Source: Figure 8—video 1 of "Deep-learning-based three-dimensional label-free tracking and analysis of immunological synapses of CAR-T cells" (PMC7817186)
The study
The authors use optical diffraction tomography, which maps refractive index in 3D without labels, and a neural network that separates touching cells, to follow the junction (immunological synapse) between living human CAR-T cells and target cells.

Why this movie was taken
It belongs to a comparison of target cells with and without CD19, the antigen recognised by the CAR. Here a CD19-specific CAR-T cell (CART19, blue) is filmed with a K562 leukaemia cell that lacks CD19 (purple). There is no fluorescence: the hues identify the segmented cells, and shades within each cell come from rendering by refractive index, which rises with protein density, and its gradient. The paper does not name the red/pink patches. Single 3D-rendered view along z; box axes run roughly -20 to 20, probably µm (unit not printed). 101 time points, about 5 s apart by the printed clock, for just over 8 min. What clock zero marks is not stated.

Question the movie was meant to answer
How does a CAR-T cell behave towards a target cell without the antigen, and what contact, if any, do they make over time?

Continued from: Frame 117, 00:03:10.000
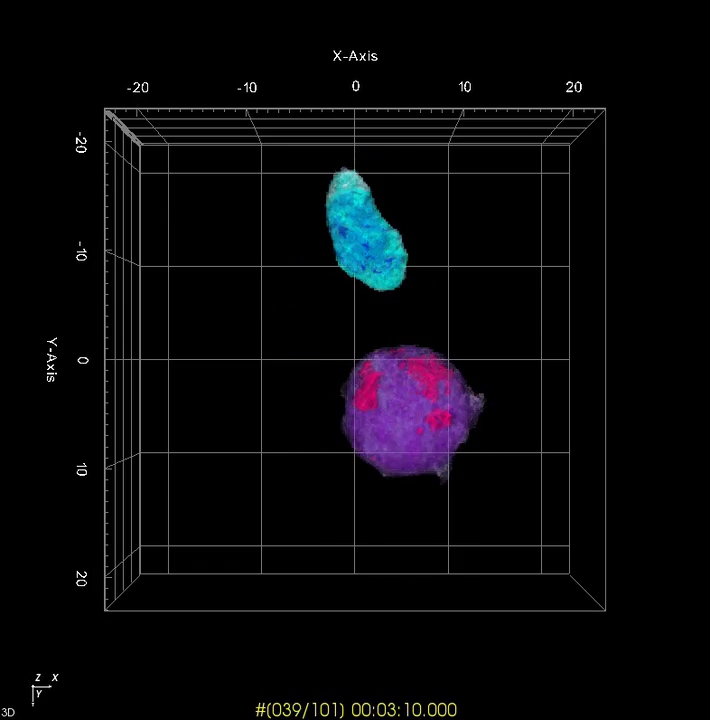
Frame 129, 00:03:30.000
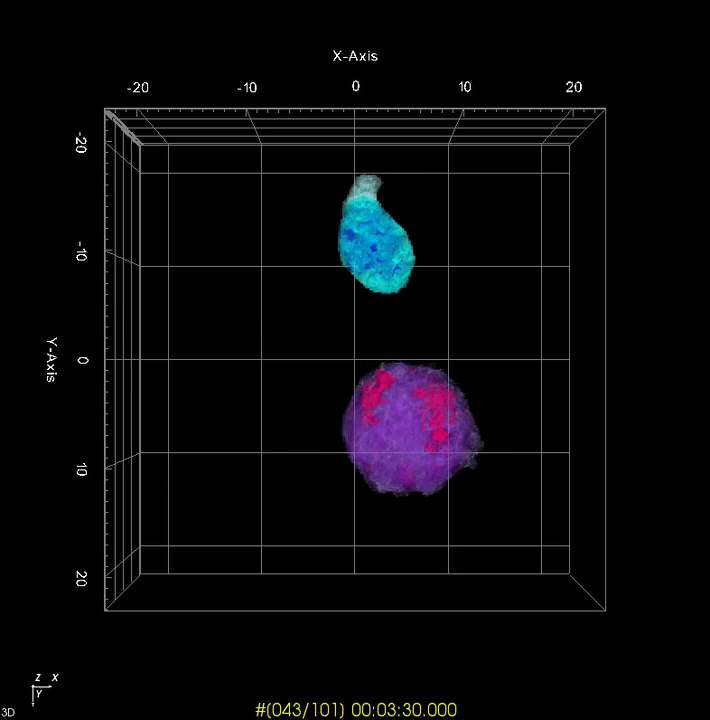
The CAR-T cell pulls its dense contents farther toward the end facing the K562 cell, consistent with the suspected polarity reversal. Its far end withdraws about 1.4 µm in the first 5 s, and the dense body becomes shorter and rounder, probably through myosin contraction. From 200 s, two small pale spikes give way to a stalk that swings sideways and thickens into a stub about 2.5 µm long by 210 s. A retraction remnant should thin, so this may be a new uropod filling with dilute cytoplasm, or renewed protrusion. The broad end still barely advances, so reversal has not become crawling.

The K562 cell moves nearly 2 µm back away from the T cell, mostly by 200 s, widening the gap to about 7 µm. Its patches and projections turn together by roughly 25° by 200 s, then slip back by about 10°, which fits passive rocking of a weakly attached cell. Its earlier approach was therefore probably drift. A tiny projection on its T-cell-facing side comes and goes without contact.

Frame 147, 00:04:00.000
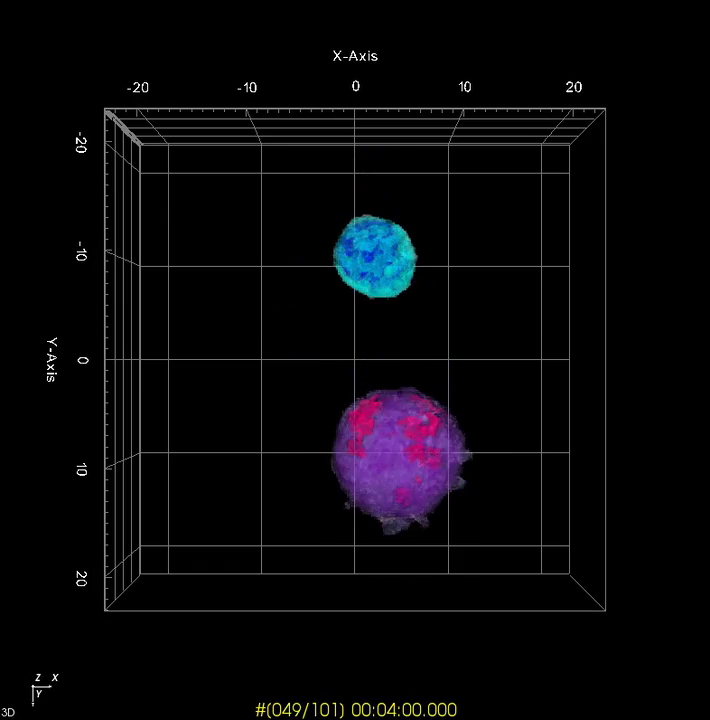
The CAR-T cell loses its elongated polarity and rounds up, so the reversal I proposed does not lead to a new front-rear axis. The pale stub mostly withdraws within 5 s and is gone by about 225 s, so it was neither a new uropod nor a lasting protrusion. The far end pulls in by nearly 4 µm while the end facing the K562 cell moves less than 0.5 µm. The cell shortens from about 12 to 8 µm, widens by about a fifth and changes little after 230 s. Cortical actomyosin tension acting all round, with loss of protrusive actin, probably drives this. Tilting along the viewing axis could contribute, but a cell merely tipping upright would not grow wider. Death is unlikely, since the outline stays smooth without widespread blebbing.

The K562 cell moves away by about 2 µm, mostly in the last 5 s, widening the gap to 8-9 µm. Its patches largely travel with it, consistent with drift and slight turning. Small projections grow away from the T cell, probably spontaneous ruffles or blebs. No contact occurs.

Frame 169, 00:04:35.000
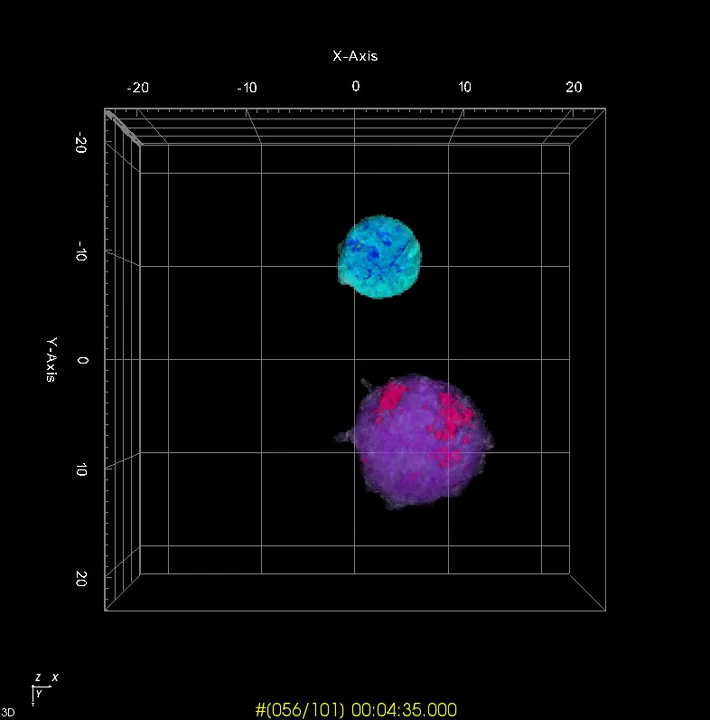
The CAR-T cell stays rounded and nearly stationary, then makes one small protrusion that does not lead to a new polarity. Its outline remains about 8 µm across and shifts less than 1 µm, so the rounding has lasted and is not just a brief contraction. By 260 s a pale process about 1.5 µm long emerges from its flank, is still there as a blunter stub at 270 s, and has shrunk to a low bump by 275 s. Local actin polymerisation could push it out, with cortical tension pulling it back; a small bleb is also possible. Its pointing mostly sideways gives no sign of bias toward the CD19-negative target.

The K562 cell moves about 2.5 µm, mostly after 260 s: first sideways, then partly toward the T cell, narrowing the gap to about 7 µm. Its lowest patch fades from view, suggesting slight rolling during drift. It grows thin projections on its flank and later on its T-cell-facing shoulder, while those on the far side shrink. With no contact, this looks like spontaneous surface activity.

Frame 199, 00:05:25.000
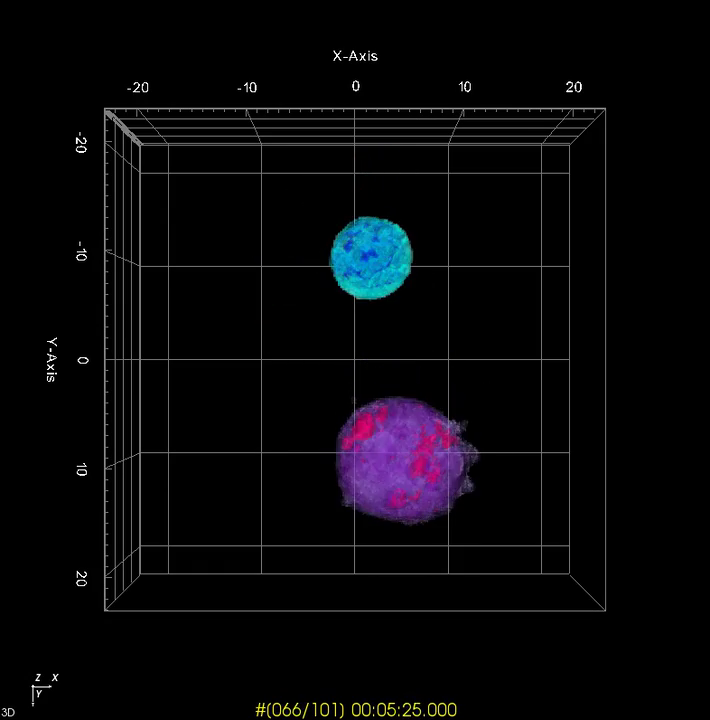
The CAR-T cell remains round and inactive, even as its potential target drifts closer and then away. It keeps its 8 µm outline, the flank bump from the last protrusion is gone by 290 s, and no lasting protrusion replaces it. One sideways shift of just under 1 µm comes between 290 and 300 s. Sustained cortical tension with little local actin protrusion would explain this; the smooth surface still argues against death.

The K562 cell moves about 2 µm toward the T cell by 305 s, narrowing the gap to about 6 µm, then retreats about 4 µm by 325 s, leaving about 9 µm, the widest yet. With no tether and a nearly still T cell, drift is likelier than attraction or pushing, and the T cell probably holds the substrate better. The K562 cell's low patch reappears by 315 s, supporting gentle rolling. Its thin flank and shoulder projections disappear while others develop on the opposite side, consistent with ongoing spontaneous ruffling or blebbing.

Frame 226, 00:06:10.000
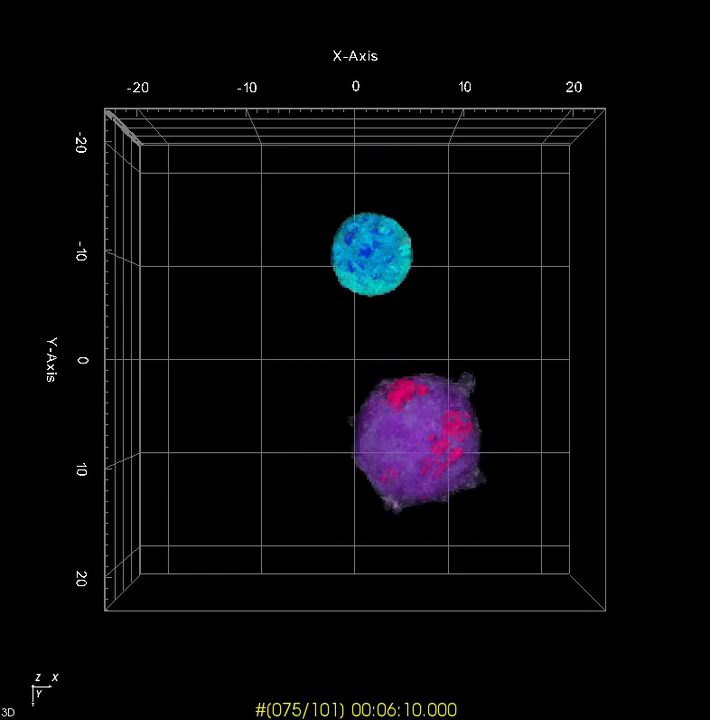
The CAR-T cell stays quiescent, while the K562 cell turns, drifts and remodels its own surface without any contact. The T cell keeps its rounded outline, jitters by under 1 µm with almost no net shift and largely retains its pattern of dense spots, so it is hardly turning either. That fits a loosely held cell with sustained cortical tension, and its smooth surface still gives no sign of death.

The K562 cell barely moves until about 345 s. It then shifts nearly 2 µm toward the T cell and, mostly after 360 s, about 1.5 µm sideways, narrowing the gap to roughly 8 µm. Its upper and lower patches turn together by about 30°, which suggests a pivot about the viewing axis more than rolling. Drift of a weakly attached cell is likelier than attraction, as no tether is visible.

From 355 s, it grows a projection on its T-cell-facing shoulder. The cell's turning would carry flank projections away from that shoulder, so this is probably new growth, a spontaneous ruffle or bleb.

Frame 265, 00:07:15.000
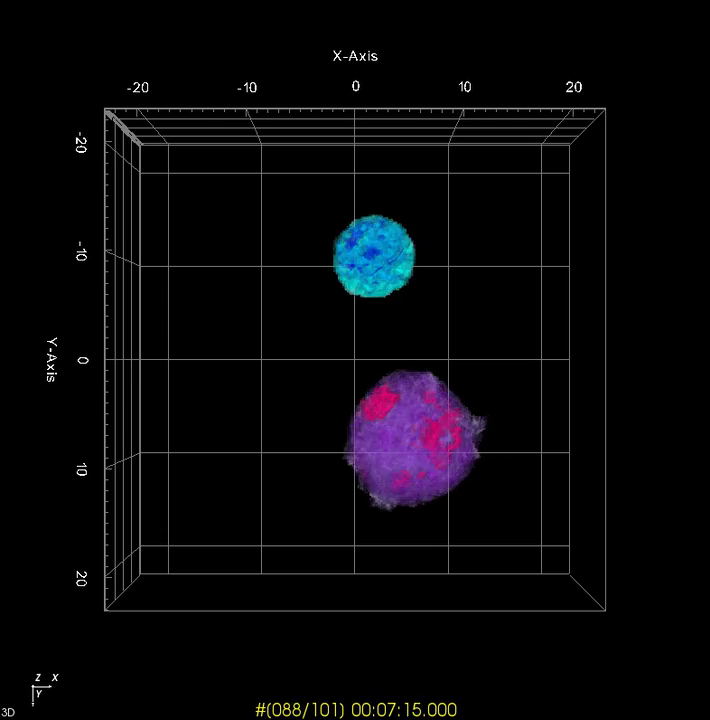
The CAR-T cell stays rounded and quiescent, so it has now gone more than three minutes without a lasting protrusion toward the CD19-negative cell. It jitters by under 1 µm with almost no net shift and keeps its main dense spots. This fits sustained cortical tension with little local actin protrusion, and the smooth surface still gives no sign of death.

The K562 cell rocks in place. It moves just over 1 µm toward the T cell by 380 s, narrowing the gap to about 6 µm, then slips back after 400 s and sideways, leaving about 7 µm. Its upper and lower patches turn together by 35-40° by 425 s, then reverse by about 15°. Such back-and-forth motion suggests a weakly held cell moved by the medium rather than directed migration. The patches on its other flank break up and regroup, suggesting slight tilting too.

Its shoulder projection is lost by 390 s, while those on the adjacent flank turn with the body and enlarge. With no contact, spontaneous ruffling or blebbing remains likeliest.

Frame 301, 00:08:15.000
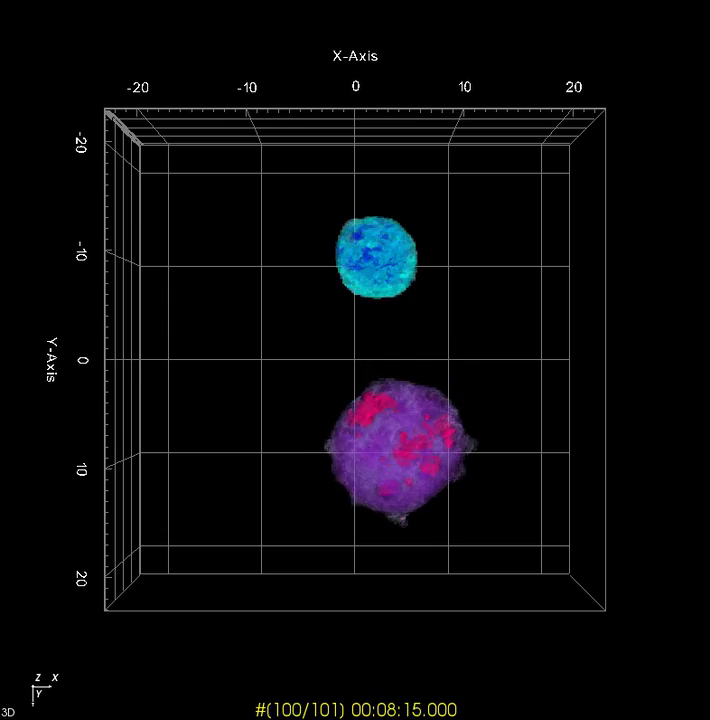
The CAR-T cell stays rounded and unpolarised, so the recording nears its end without a synapse. It shifts about 1 µm away from the K562 cell between 445 and 455 s, then slips back by 495 s. With no protrusion leading either step, passive movement is likelier than crawling. A slight flattening of its outline at the end is too small to call repolarisation.

The K562 cell approaches by about 1.5 µm by 445 s, narrowing the gap to 5 µm, then drifts back and sideways, leaving about 7.5 µm. Its upper and lower patches rock through roughly 20° and return, as expected of a weakly held cell. Small projections rise on its T-cell-facing side, clearest at 465-475 s, and are gone by 495 s, probably spontaneous ruffles or blebs, since they touch nothing.

Across the movie, any contact was confined to brief touches in the first minute. That fits a CAR without CD19 to sustain adhesion, but one pair cannot show that missing antigen caused the later quiescence.

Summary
A CAR-T cell searches by pairing actin-driven protrusion with myosin contraction, and normally stabilises contact when its CAR binds antigen. Here the CAR-T cell begins elongated and separated from the K562 cell. During the first minute it pivots and extends short processes. It comes within about 0.5 µm at 30-35 s and follows closely until 45 s, while the K562 cell jumps about 2.5 µm twice. At 55 s one low-density lobe meets the K562 outline, and it is gone 5 s later. From 65 to 205 s the T cell turns away, forms and loses low-density lobes, and shifts its dense contents between its two ends. Its presumed front and rear therefore change, without sustained crawling; one end often stays nearly still, probably attached. It shortens from about 16 µm at 160 s to 12 µm at 195 s, then rounds up to about 8 µm between 210 and 240 s, probably under all-round cortical tension. It stays that way until the end, apart from one small protrusion at 260-275 s.

The K562 cell stays round, drifts and rocks by a few µm, and makes small surface projections, probably ruffles or blebs. Its mean squared displacement, about 0.8 µm² over 5 s and 3.7 µm² over 20 s, then levelling off, is of the order expected from thermal motion of a loosely held cell this size. Its steps are nearly unrelated to the T cell's, so no attraction needs to be invoked. Neither cell collapses or blebs widely, although nothing here reports viability.

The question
The CAR-T cell makes at most one visible touch with the CD19-negative K562 cell, at 55 s, then remains separate. At that time, this single view cannot distinguish touching from passing at different heights. A thin gap is visible even at 30-35 s, and wider ones at 0, 75, 145, 240 and 495 s; a gap seen in projection argues against contact at any depth, except through processes too thin to resolve. No flattened interface, lasting adhesion or synapse forms.

The companion movie with a CD19-positive K562 cell (Figure 8—video 2) shows the contrast. There a CAR-T cell also sends out a low-density protrusion, but after first contact at about 5 min 20 s it broadens within roughly a minute into a flat interface that persists for many minutes. Cytotoxic T cells elsewhere likewise reorganise synaptic actin within about a minute of contact (PMC4448150). This movie therefore answers the question partly: it clearly shows no stable engagement for this pair, as expected without antigen. One pair over 8 min, with hardly any contact in which recognition could fail, cannot show that missing CD19 caused it.

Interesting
1. The CAR-T cell goes from active reshaping to rounded quiescence, finishing within about 30 s a shortening that began near 160 s, and stays there for over 4 min. The change is clear; its cause is not. It could be lost adhesion, rest after failed probing, or imaging stress. In the companion movie a round CAR-T cell elongates before meeting its target, so rounding need not be final. Filming T cells alone, on ICAM-1 or at lower light dose, with calcium and viability reporters, would separate these.

2. The CAR-T cell redistributes its dense contents between its ends before rounding (145-205 s), with little crawling. This could be unstable polarity driven by contractile flow; I am moderately sure, though tilting contributes uncertainty, and the edge of the imaged volume appears to cut off the far end at 145-155 s. Labelled actin, myosin and nucleus, with myosin inhibition, would test it.

3. The K562 cell starts smooth and becomes rougher over the first two minutes, then forms and loses projections while untouched, including on its T-cell-facing side at 465-475 s. The CD19-positive K562 cell in the companion movie stays smooth before contact. The projections are probably spontaneous ruffles or blebs, with low confidence about which; a delayed effect of the early close approach cannot be excluded. Actin and membrane labels would distinguish them, and solitary K562 cells would show whether a nearby T cell matters.

